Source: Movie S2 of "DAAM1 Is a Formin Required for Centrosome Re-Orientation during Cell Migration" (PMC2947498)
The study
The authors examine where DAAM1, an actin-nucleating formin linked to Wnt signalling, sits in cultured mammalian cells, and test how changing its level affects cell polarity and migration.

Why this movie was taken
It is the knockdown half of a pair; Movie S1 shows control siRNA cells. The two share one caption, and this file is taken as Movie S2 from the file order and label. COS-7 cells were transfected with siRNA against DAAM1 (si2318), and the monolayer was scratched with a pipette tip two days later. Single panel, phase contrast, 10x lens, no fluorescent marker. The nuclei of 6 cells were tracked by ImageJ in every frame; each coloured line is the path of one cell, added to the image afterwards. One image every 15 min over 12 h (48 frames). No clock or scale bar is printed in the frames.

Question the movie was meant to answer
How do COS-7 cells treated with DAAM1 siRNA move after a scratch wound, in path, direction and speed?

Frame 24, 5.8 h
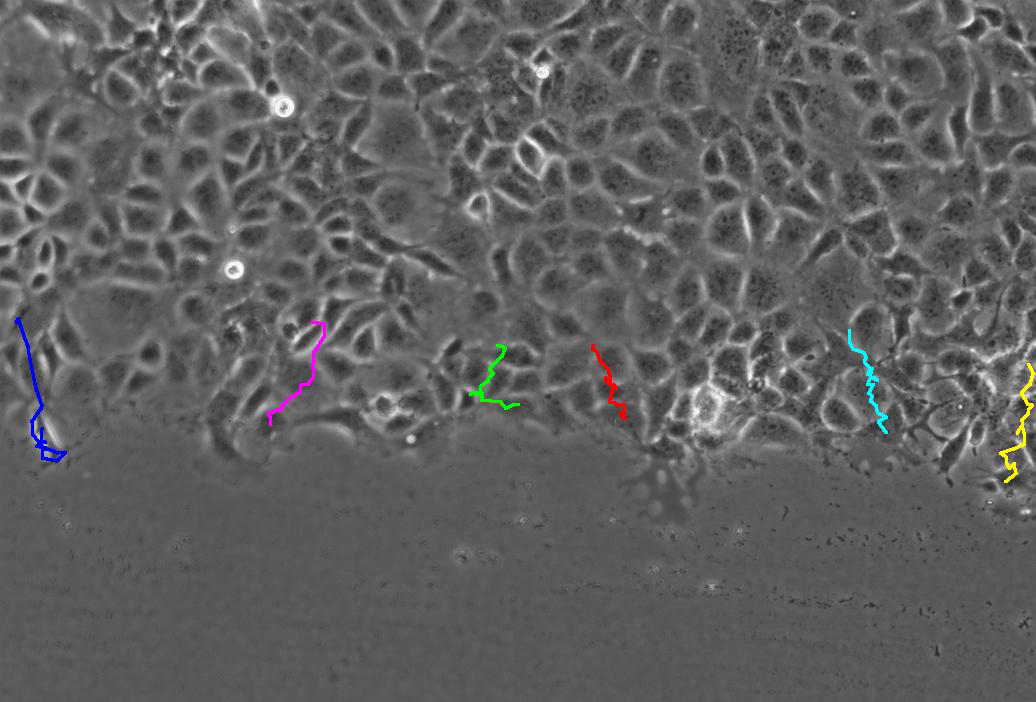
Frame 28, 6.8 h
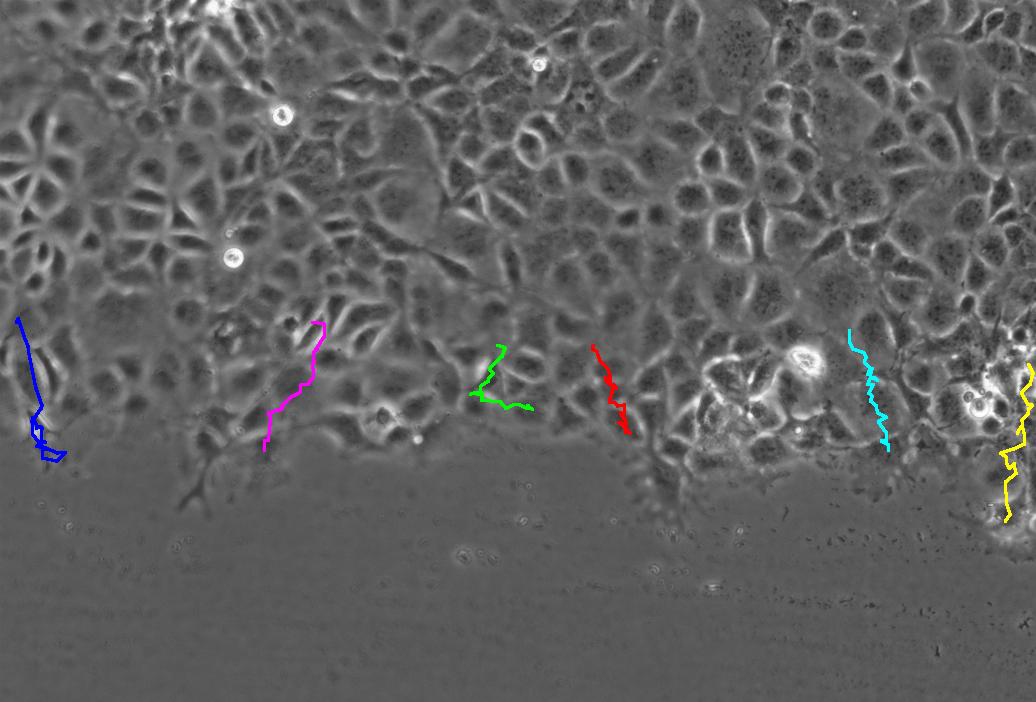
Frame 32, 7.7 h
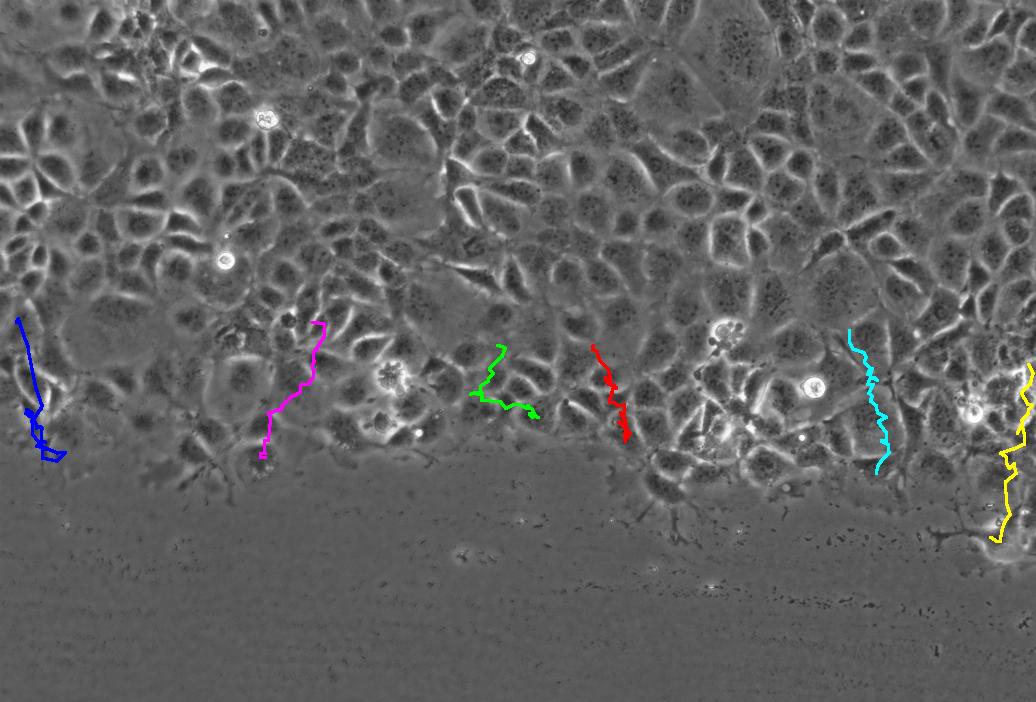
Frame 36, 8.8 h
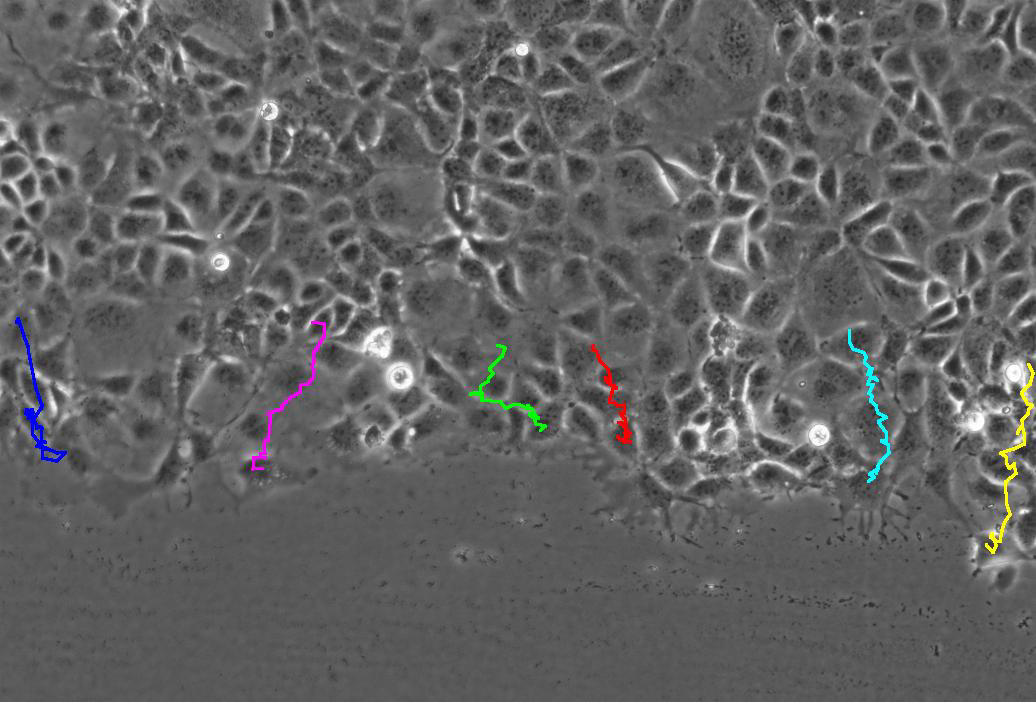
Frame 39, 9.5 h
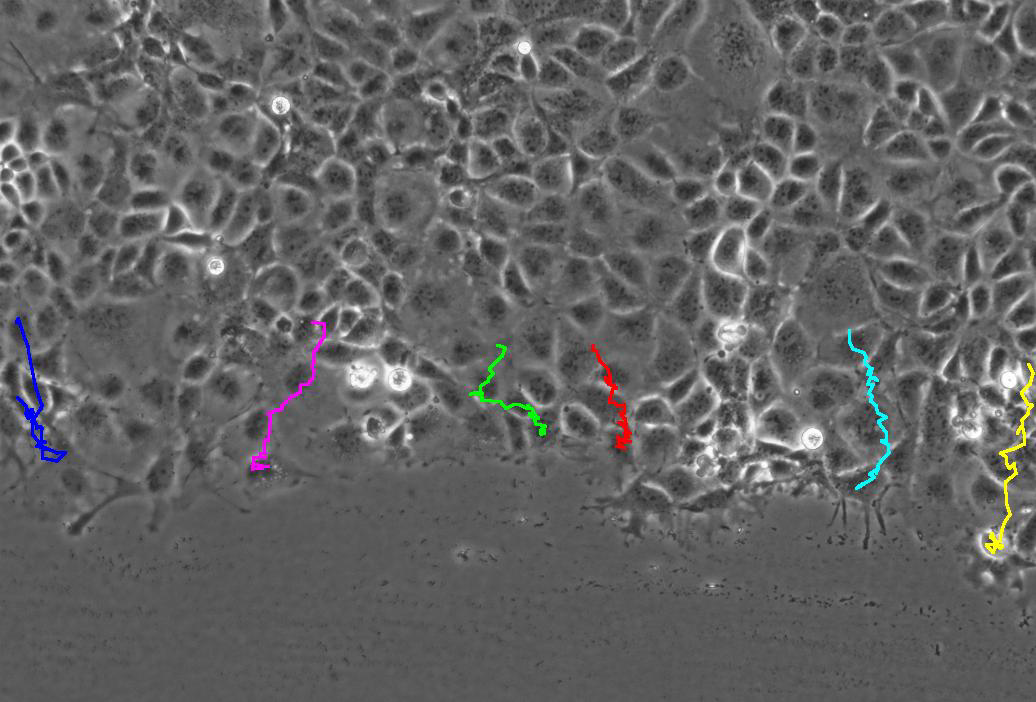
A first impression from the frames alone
Blebbing begins almost together, and only in the previously folded stretches. Between about 6.2 and 7.7 h, strongly blebbing or balled-up cells appear in all three stretches the scratch had folded (seen). The smoother edge between them shows few or none. These sites had looked recovered for 3 h or more, so the cells seem to keep a memory of damage and fail after a common delay. Delayed anoikis-like or damage-induced apoptosis would fit, and reduced DAAM1 could add to it by slowing re-adhesion (inference). The notes record the blebbing cells but not how place and timing match the folds.

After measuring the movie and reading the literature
Late cell death at the scratched edge
In one knockdown movie, eight cells that shrank, bubbled or balled up like dying cells all lay where the scratch had crumpled the wound edge, six of them 6 to 8 hours later, but the control movie shows cells rounding at that time in columns that were not crumpled.

What is missing comes first: no death marker, no second knockdown wound, no fold-free wound, no blind scoring, and no tally of deaths deep in the sheet. The one control movie does not show the claimed link to folds.

A pipette tip that scrapes a cell sheet tears some cells away and rolls others into a ridge. In this movie the ridge is bright at three places. The first reader saw cells bubbling there, almost together, hours later. The events are real. In the middle fold a cell shrinks and blebs at 6.25 h, in the right fold one balls up at 6.5 h, and in the left fold one retracts at 7.0 h and then blebs. Later ones bring the count to seven, and an early shrinking body at 2.75-3.0 h in the right fold makes eight. The shapes look like apoptosis; that is inference. Focus sharpens suddenly at 7.5 h, after the first events.

Place holds in this field: 8 of 8 events sit in columns bright at the start. But such columns are half to two thirds of the edge, so chance gives p=0.05-0.10, or 0.13-0.31 by sites. The wide gaps showed no bleb-and-ball event, though they held some bright contracted cells, and the deep sheet had bright contractions. Timing is weaker. Six of eight events fall within 2 h, a window chosen afterwards; with the early body included, the spread of first onsets across folds is unremarkable (p=0.32). Two of the three folds had not lost their bright material. One dying cell, followed back in detail, was flat and spread beside the old clump, against simple failure to re-attach.

In the control, cells also round up from about 7 h and one fragments. One lay at x~800, in a column that was not folded, though by then well behind the front. Late rounding therefore does not need DAAM1 loss. Control folds were milder, so a fold effect is not excluded.

The source passages mention no death, and Figure 4 shows tracks on the first image, protrusions and Golgi angles. Delayed death after wounding is known: bovine corneal endothelial sheets show caspase-dependent apoptosis peaking at 2 h and again from 8 h. What is left as new is only the match with folds, in one field. I read this as ordinary delayed wound-border death; that crumpling directs it is untested. Interest is low.

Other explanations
1. Focus or illumination artefact: events begin before the F31 refocus, though it explains part of the later brightness rise; 0.05. 2. Mitotic rounding: the balls followed persist for hours undivided; 0.05 for the set. 3. Dish-wide late stress (imaging, transfection, crowding) with no fold link: bright area rises slowly in the deep sheet of both movies (main 1.0 to 4.3, control 2.3 to about 5) and control cells round at x~800, fold profile 0.1; against, the wide knockdown gaps show no bleb-and-ball event; 0.35. 4. Chance match of place with three folds: p=0.13-0.31 by sites; 0.25. 5. Corpses in the piles harm neighbours (abstract of PMC3312890, neurons): fits 1 cell, flat and beside the left clump; untested; 0.15. 6. Anoikis of cells that failed to re-attach: 1 of 1 cell followed back in detail was flat and spread just before; the other 7 were not traced to their start; 0.1. These overlap and need not sum to 1.

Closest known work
PMC6409003 (opened), the nearest: front cells of wounded bovine corneal endothelial monolayers undergo caspase-dependent apoptosis in two stages, the first peaking at 2 h, the second starting at about 8 h and growing with distance migrated. Same: delayed death near a mechanical wound, similar times. Differs: cell type, fixed nuclei counts. Left as new: only the match with initially folded stretches, in one COS-7 field, not repeated in the control. PMC8064576 (opened): scratch versus barrier removal, effects on migration. PMC3795020 (opened): scratch and non-traumatic migration assays. Neither maps death to folds in the passages read. PMC3312890 (not opened; abstract): corpse contact induces apoptosis in neurons after injury. DAAM1 survival search: nothing on wound-edge death in the openings listed.

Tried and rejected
A local-texture detector returned over 100 candidates, mostly contracted live cells and focus changes, and its output was cut off before the control list; not used for counts. Bright-area curves are confounded by refocus and taller piles; they support place but do not date events. Events were picked by eye, not blind, and the 2 h window was chosen after seeing them. A knockdown-versus-control death rate was not attempted: one movie each, with different density, folds and focus. Deep-sheet deaths were viewed but not tallied.

